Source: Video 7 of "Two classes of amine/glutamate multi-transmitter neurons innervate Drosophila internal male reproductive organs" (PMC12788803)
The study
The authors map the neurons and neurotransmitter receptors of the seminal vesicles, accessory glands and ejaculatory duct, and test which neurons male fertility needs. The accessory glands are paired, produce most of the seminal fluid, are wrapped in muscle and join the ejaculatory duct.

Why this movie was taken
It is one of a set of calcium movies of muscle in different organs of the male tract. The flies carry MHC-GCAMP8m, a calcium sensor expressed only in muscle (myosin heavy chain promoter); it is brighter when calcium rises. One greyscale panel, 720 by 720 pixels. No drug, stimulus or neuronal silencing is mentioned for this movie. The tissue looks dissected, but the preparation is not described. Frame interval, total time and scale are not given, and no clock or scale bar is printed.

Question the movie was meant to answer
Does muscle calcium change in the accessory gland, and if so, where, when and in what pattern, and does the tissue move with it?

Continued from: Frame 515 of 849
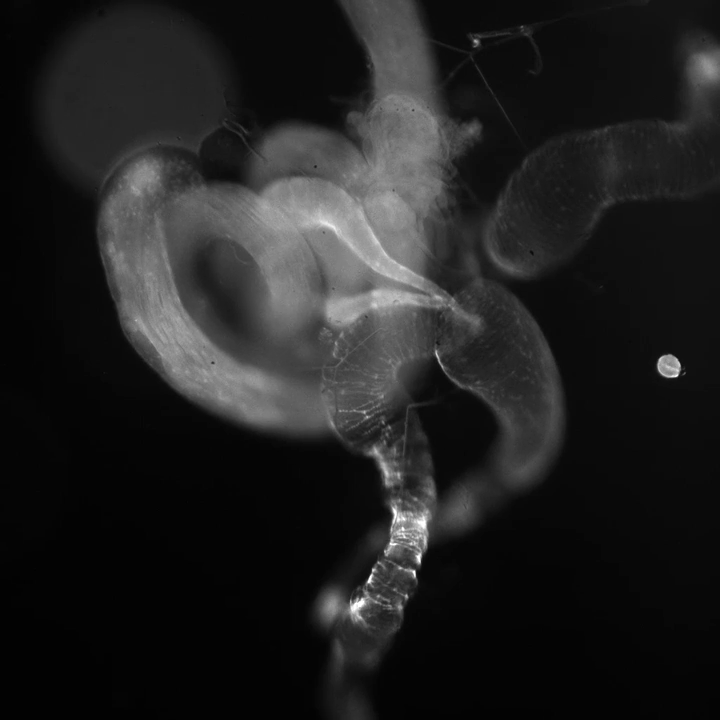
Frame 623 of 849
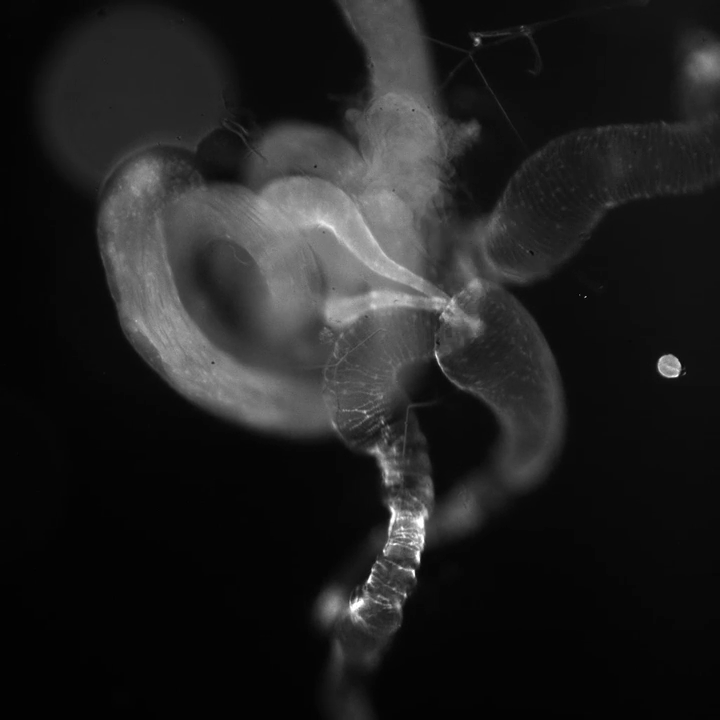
The right lobe's pacing falters and then resumes. After the ninth wave no activity appears for twice the usual spacing: the tenth starts about 112 frames after it, locally at the base, and its MHC-GCaMP8m band pinches the far bend 74 frames into this interval. The gap is genuine, so a failed or delayed trigger is plausible.

While that band is still at the bend, hoops in the far part of the blunt-ended tube's arm fire. The wave runs along the arm, crosses the waist and recruits the blunt segment within about six frames, and the tube narrows. The waist is therefore a conditional block. The blunt segment had rested about 230 frames since its last firing, whereas the waist blocked when it had fired about 65 to 110 frames before, so recovery of excitability may decide the outcome.

As the tube clears, the blurred tube behind the vesicle outlets lights up and its signal reaches the right lobe. The eleventh wave then begins there, lighting only the joined vesicle ends and a small cap of lobe muscle around them. Starts with this prelude favour the corner beside the outlets, while local starts light basal fibres more evenly, so the site that leads probably depends on the trigger.

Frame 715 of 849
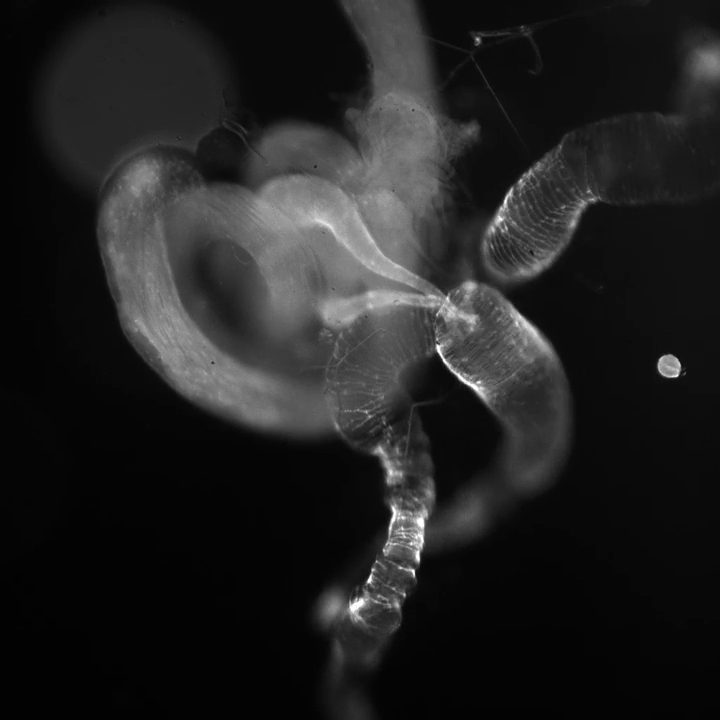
The right lobe's trigger zone fires twice in quick succession, then returns to its usual spacing. The wave just starting before this interval becomes a pinched MHC-GCaMP8m band near the bend 15 frames later, with the base dark. Yet the base fires again only about 21 frames after that start, and this wave follows the first round the bend, so it is a new start rather than a reflection. No fresh signal arrives from behind the vesicle outlets before it. Basal muscle can therefore refire within about 20 frames, so slow recovery of excitability is unlikely to set the length of the usual rests; variable pacemaking or nerve input fits better. After a quiet rest, the next wave starts about 65 frames later, again locally.

The blunt-ended tube's blunt segment fires at nearly the same moment while its arm stays dark and wide. Signal appears first beside the waist and reaches the hoops near the tip within about six frames, opposite to its last separate firing. The segment can therefore start from either end, and the waist again blocks spread into the arm. It starts fractionally before the lobe, but earlier separate firing did not, so a shared trigger is not established.

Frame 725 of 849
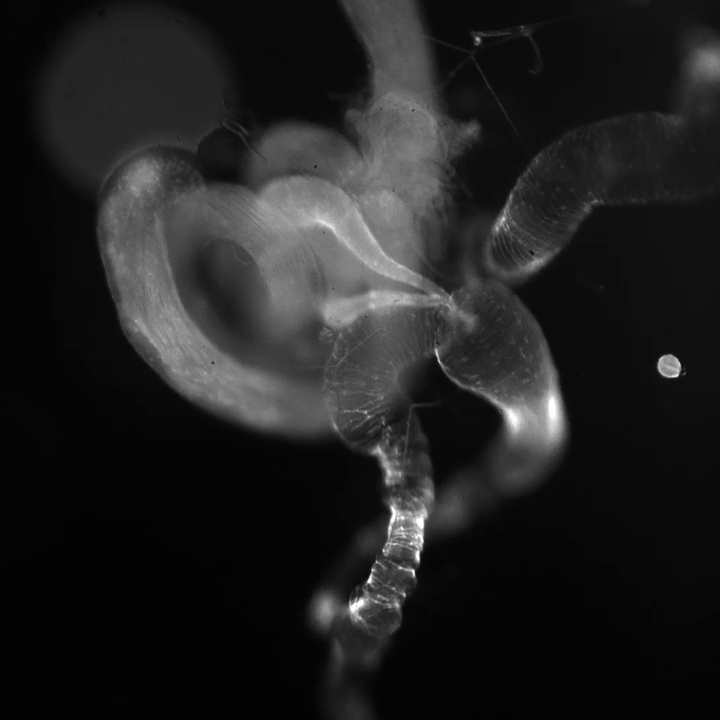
The right lobe's muscle carries its newest calcium wave from the base to the far bend, tightening it into a ring as it goes. MHC-GCaMP8m starts lit over the near half, then clears from the base and joined vesicle ends while the band pinches the bend, shortest and brightest at the end. The relaxed base rounds out behind it. The out-of-focus tube beyond shifts, probably because the squeeze pulls or fills it.

The blunt-ended tube's blunt segment reaches its narrowest and begins to recover: its hoops dim first beside the waist and last near the blunt end. This follows the order in which they lit, so the firing swept from the waist to the tip rather than merely clearing more slowly there. The segment loses about a quarter of its width while the dark arm beside it widens by about a sixth, so fluid is probably driven out of the segment into the arm. The arm never visibly joins in.

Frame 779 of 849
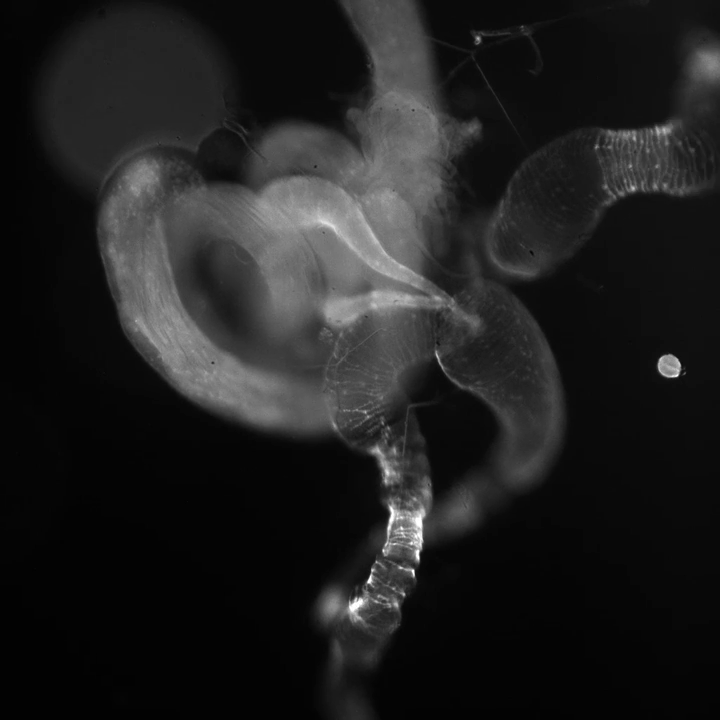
The blunt-ended tube's arm now fires while the right lobe rests, with no activity in the lobe or the blunt segment just before it, so the arm has a trigger of its own. The lobe's last wave leaves only a faint MHC-GCaMP8m trace past the bend within nine frames, then the wall stays smooth and dim. No new start is visible about 70 frames after that wave began, so this rest is already slightly longer than the usual spacing.

The arm goes from dark to strongly lit within one or two images, showing each circular fibre as a separate hoop. It begins to narrow up to a sharp border at the waist, while the dark blunt segment, still smaller since its own contraction, starts to widen, probably filled by returning fluid. That segment fired only about 68 frames ago. The waist also blocked arm activity about 108 and 66 frames after the segment had fired, and passed it after rests of 200 frames or more. Incomplete recovery of the blunt segment is therefore a good explanation of the stop, unless the front is simply caught before crossing.

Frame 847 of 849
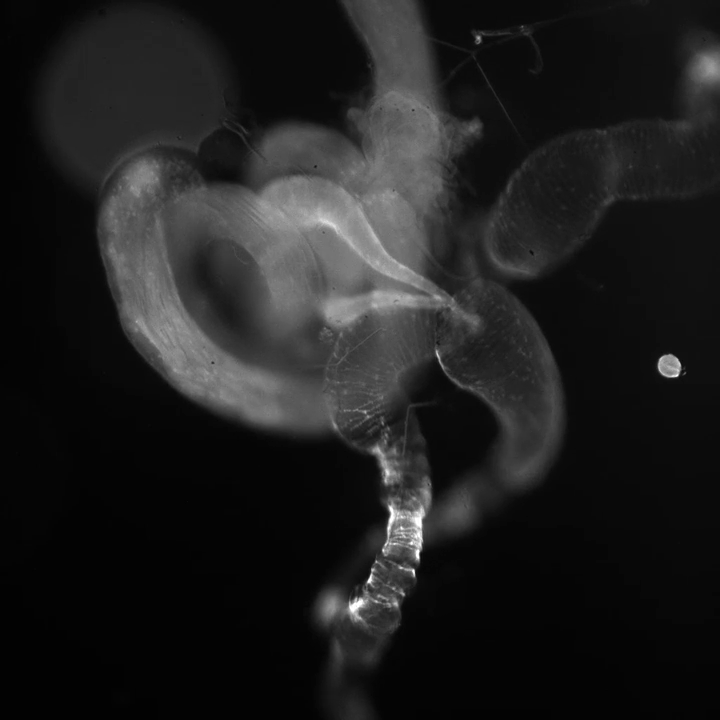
The right lobe fires once more after an unusually long rest, again on the heels of a wave in the blunt-ended tube. The arm's activity starts on the side toward the waist and runs away from it along the arm, narrowing it, and the blunt segment never fires, so the waist did block. About 25 to 35 frames after the arm fired, the blurred tube behind the vesicle outlets brightens and its MHC-GCaMP8m signal reaches the right lobe. Basal muscle and the joined vesicle ends then light together as a small cap, about 102 frames after the previous start. Each of the six arm firings seen has been followed in this way, 21 to 38 frames later, which makes a gland wave exciting the lobe more likely than coincidence.

The band then pinches mid-lobe with the base already dark, reaches the far bend and clears, leaving a smooth, relaxed wall. The long rest shows that local pacing can pause for nearly twice its usual interval, and here it ended when activity arrived from the neighbour.

Both coats end at rest, while the lower tube's hoops stay bright.

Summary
Muscle coats along the male tract fire local calcium transients that shorten circular fibres and squeeze the tubes. The right lobe, probably the anterior ejaculatory duct because both vesicle outlets open into it, starts 14 waves at its base, after one already at the bend in frame 1. Each contracts into a pinched MHC-GCaMP8m band, passes the far bend and clears. Starts are often 46–65 frames apart but range from 21 (623 to 644) to 112 (463 to 575). The blunt-ended tube, plausibly the tip of an accessory gland, fires eight times: its arm with the blunt segment (near 205 and 595), its arm alone (5, 319, 427, 779) or its blunt segment alone (361, 709). The two coats are not fully independent. All six arm firings are followed, 21–38 frames later, by a right-lobe wave, and a blurred tube behind the vesicle outlets lights with or shortly before that start (25, 235, 337–347, 461, 619, 805). The other eight lobe waves lack this prelude. The lower tube shows sustained signal and narrows in two steps, abruptly at its far end near 265–300 and at its neck near 475–520. The neighbouring lobe never visibly joins. Whether fluid moves is inferred, because lumen contents are not visible.

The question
Muscle calcium clearly changes and the tissue moves with it. In the probable gland tip, the arm narrows by about a quarter to a third when it fires (for example 319–325 and 427–437). The blunt segment narrows by about a quarter when it fires alone (359–367, 707–719), and the silent neighbour widens, as expected if fluid shuttles between them. In the right lobe, waves run from base to bend (73–85, 239–253, 709–725), with narrowing at the band. The same study describes such waves in the ejaculatory duct, so I would not count them as gland activity, though the frames carry no labels. Calcium and constriction coincide, but no manipulation shows that one causes the other. Each image is held for three frames, so timing is even in steps of three, but without a real frame interval, rates and speeds remain unknown.

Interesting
1. A gland wave may set off a duct wave, loading fluid and then expelling it. The order arm, blurred tube, right lobe occurs six times out of six. Confidence: high for the sequence, moderate for causation, because the path between arm and blurred tube is out of view and a shared trigger could act with a delay. Test by stimulating the gland tip, cutting the gland at its base, and silencing nerve input with tetanus toxin.

2. The site that leads the duct wave depends on its trigger. With the gland prelude, the corner at the joined vesicle ends leads (347, 623, 811); without it, basal lobe fibres lead or fire together with the vesicle ends (295, 409, 709). Confidence: moderate, since each start spans only one or two images. Test with faster, timed imaging.

3. The waist of the blunt-ended tube may be a gate set by recovery. Arm activity stopped when the blunt segment had fired about 66–108 frames before (317, 425, 775) and crossed after rests of about 200 frames or more (near 205 and 595). Confidence: low to moderate, from five cases. Test by pacing the arm at set delays, then disrupting gap junctions in muscle.

4. The lower tube's stepwise narrowing could be sustained tone, perhaps holding a passage closed. Confidence: low, because tilt, focus or deterioration after dissection could contribute. Test with a calcium-insensitive muscle marker, volumetric imaging and calcium-free saline.

